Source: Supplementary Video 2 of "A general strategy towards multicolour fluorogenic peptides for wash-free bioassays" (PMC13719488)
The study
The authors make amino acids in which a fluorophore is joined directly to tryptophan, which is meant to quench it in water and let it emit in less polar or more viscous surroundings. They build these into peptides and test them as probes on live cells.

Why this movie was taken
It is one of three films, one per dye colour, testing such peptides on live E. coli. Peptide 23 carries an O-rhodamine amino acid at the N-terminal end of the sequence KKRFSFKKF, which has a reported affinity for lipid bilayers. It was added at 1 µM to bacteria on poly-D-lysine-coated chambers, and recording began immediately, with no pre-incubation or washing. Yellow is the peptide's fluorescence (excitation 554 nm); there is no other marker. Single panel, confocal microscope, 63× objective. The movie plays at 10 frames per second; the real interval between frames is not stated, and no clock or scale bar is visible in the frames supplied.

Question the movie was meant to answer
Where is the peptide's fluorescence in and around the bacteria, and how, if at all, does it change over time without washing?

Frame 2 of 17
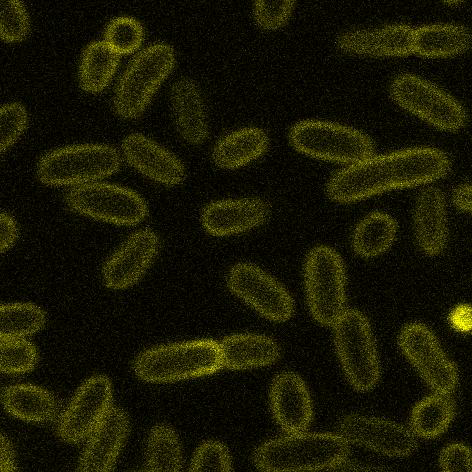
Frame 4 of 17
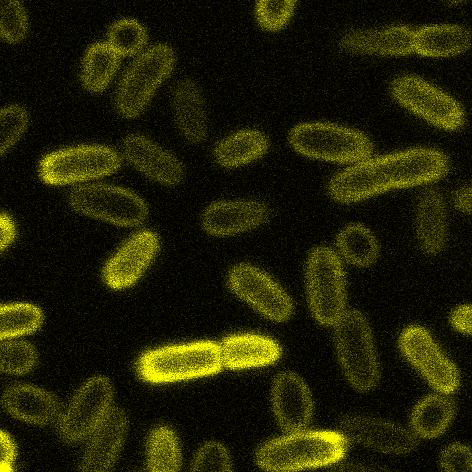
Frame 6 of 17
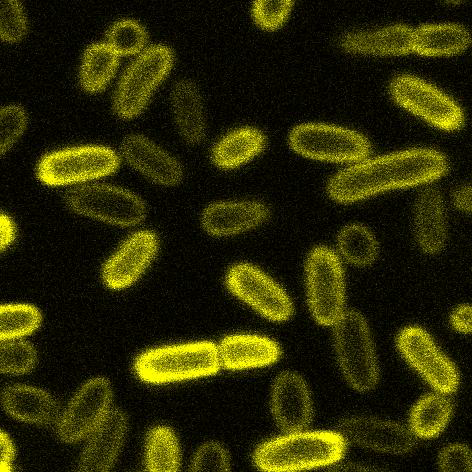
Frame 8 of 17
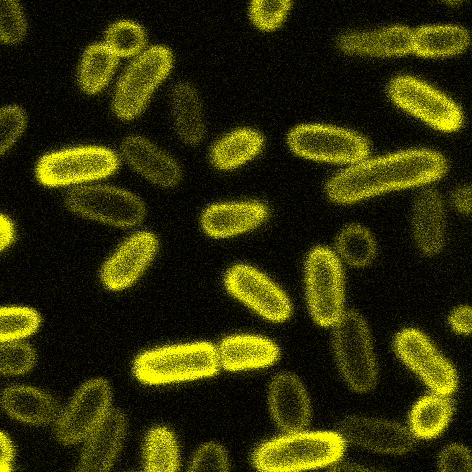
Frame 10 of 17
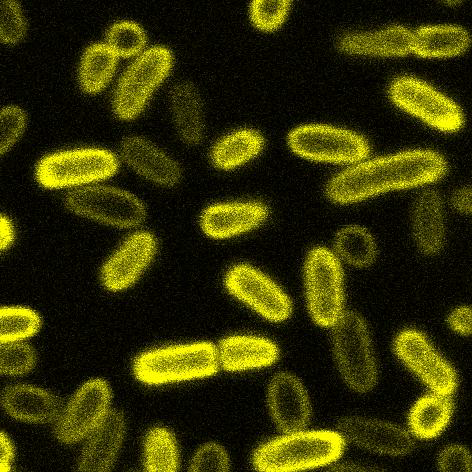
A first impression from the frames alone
Two joined rods load together, starting from the junction between them. Seen: one rod already has a brighter rim at the junction in frame 2. By frame 3 both rods are strongly loaded, with the junction halves leading, and the far ends follow, while most neighbours stay dim. Established: late in division, sisters can still share outer membrane and periplasm, and in other work rhodamine-labelled LL-37 enters E. coli at septa (PMC5509375). Inference: one breach at an unfinished division site may have loaded both sisters, so the pair could show whether their periplasm is still joined. Separate entry on each new pole would look much the same, and this is one pair.

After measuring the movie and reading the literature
Peptide fills two touching bacteria from shared end
In one pair of bacteria touching end to end, a glowing membrane-seeking peptide brightens first at the touching end of one cell and then fills both within a frame, but touching pairs as a group did not fill together more than chance, and the film cannot show whether the two cells are still joined.

First, what is missing. Whether one breach served two joined cells needs a division marker, photobleaching of a periplasmic protein and faster frames; none exist here. The one relevant test available came out against a special pair effect: across three movies 3 of 10 end-to-end pairs loaded within a frame of each other, against about 2 expected from all rod pairs.

What is seen is sound for this one pair. Peptide 23 first coats every bacterium faintly, then individual rods brighten one by one. In frame 2 the left rod's rim is nearly twice as bright towards the junction (123 against 54-69 far away), the steepest of 56 rod ends in the field (1.68, next 1.34). The right rod is not clearly raised beyond overlap (rank 7). One frame later both are bright (means 124 and 146, from about 50), and the right rod's progress falls steadily away from the junction, 0.85 to 0.55. Saturation is negligible. Corrections to the first reading: the left rod leads alone, its far pole is not last, and a whole-rod asymmetry test does not flag either rod, because the filling falls between frames.

End-led filling does not need a joined partner: 25 of 40 strongly loading rods gained at least 1.5 times more at one end, including a rod that led strongly from the end touching a rod that stayed dim. Six of ten end-to-end pairs were discordant. Against separate entry, both rods here fill within a frame, and a second collinear pair also led from its junction, though it is poorly focused and cut by the field edge. A cleft and a 1.42-fold length difference count mildly against joined sisters. Two long undivided rods showed no mid-cell-led wave.

Junction-led entry is known. Nearest is rhodamine-LL-37, which brightens from the septum outward; FITC-CATH-2 favours the septum and complement pores favour division and new poles. Stationary cells showed random LL-37 puncta, a caution because these bacteria came from an overnight culture.

The source text and Supplementary Fig. 27 report envelope staining and transverse profiles only. Fig. 3b could not be opened.

I conclude: one real pair, a new example of a known kind. That the touching ends are sister poles is inference, and a shared breach is untested, at about one in five.

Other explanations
1. One shared breach in a joined periplasm or outer membrane (about 23 %). For: both rods fill within a frame; right-rod gradient from the junction; second collinear pair (c3/c4, onsets 6 and 5) also led from its junction, gains -0.73 and 1.89 log2 towards it. Against: no excess of concordant pairs (3 of 10 vs about 2); right rod not elevated in frame 2; cleft; 1.42-fold length difference, unusual for sisters unless tilted. c3/c4 is partly out of focus and cut by the field edge.
2. Separate breaches on abutting ends (about 57 %). For: end-led onset in 25 of 40 strong loaders; 6 of 10 end-to-end pairs discordant (20/24, 25/30, 36/32, 12/10, and two in Video 3). Against: both of these rods fill within one frame, and an untested link between the two events is possible.
3. Chance adjacency of two early loaders (about 15 %). For: 5 of 28 rods reach onset at frame 3; concordance in pairs is near background. Against: both led from the shared end.
4. Overlap, saturation or focus artefact (about 5 %). Overlap suffices for the right rod's frame-2 end but not for the left rod's flank gradient or the frame-3 rise.

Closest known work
Nearest: PMC5509375 (opened). Rhodamine-LL-37 weakly coats all cells, then septating cells brighten from the septum outward over the periplasm in 5-10 min, with dequenching. Same: weak coat, then brightening from a division-like site. Differs: peptide, growing cells, visible septa.
PMC5021996 (opened): 0.9 uM FITC-CATH-2, septum of dividing cells brighter, both parts of a dividing cell traced. Differs: peptide; propidium iodide co-stain.
PMC12852941 (opened): complement pores start at division poles and new poles of E. coli. Differs: agent.
PMC6298785 (opened): LL37 uptake depends on cell cycle; cites septal binding.
PMC11774018 (opened): stationary cells show random LL37 puncta, not septal binding, a caution since these cells came from an overnight culture.
Left as new: only one pair showing the pattern with a fluorogenic KKRFSFKKF peptide. The shared-breach idea was not found in the passages read, and is untested here.

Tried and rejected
Saturation or display artefact: rejected for frames 2-3.
Overlap: rejected for the left rod (1.68, rank 1 of 56 ends), not for the right rod in frame 2 (rank 7).
Rule that touching pairs load together: not supported. 3 of 10 end-to-end pairs against about 2 expected. An earlier list mixing end and side contacts gave mean onset differences of 6.4 vs 5.0, 5.3 vs 6.8 and 2.7 vs 2.6 frames, touching vs all pairs. Pairs were picked by eye and few, so a modest effect would be missed.
Gain-asymmetry test: flags end-led rods elsewhere but not the reported pair, so it cannot confirm it.
Mid-cell loading of long rods (c14, d17): no mid-cell-led wave in 2 of 2, which is against a general division-site rule, though no septum was identified.
Flank gradient excluding the outer 15 % at each end: left rod -0.16 against field SD 0.12, not discriminating.
Onset for e11b in Video 3 was mis-scored as never loading and was set by hand to frame 3.

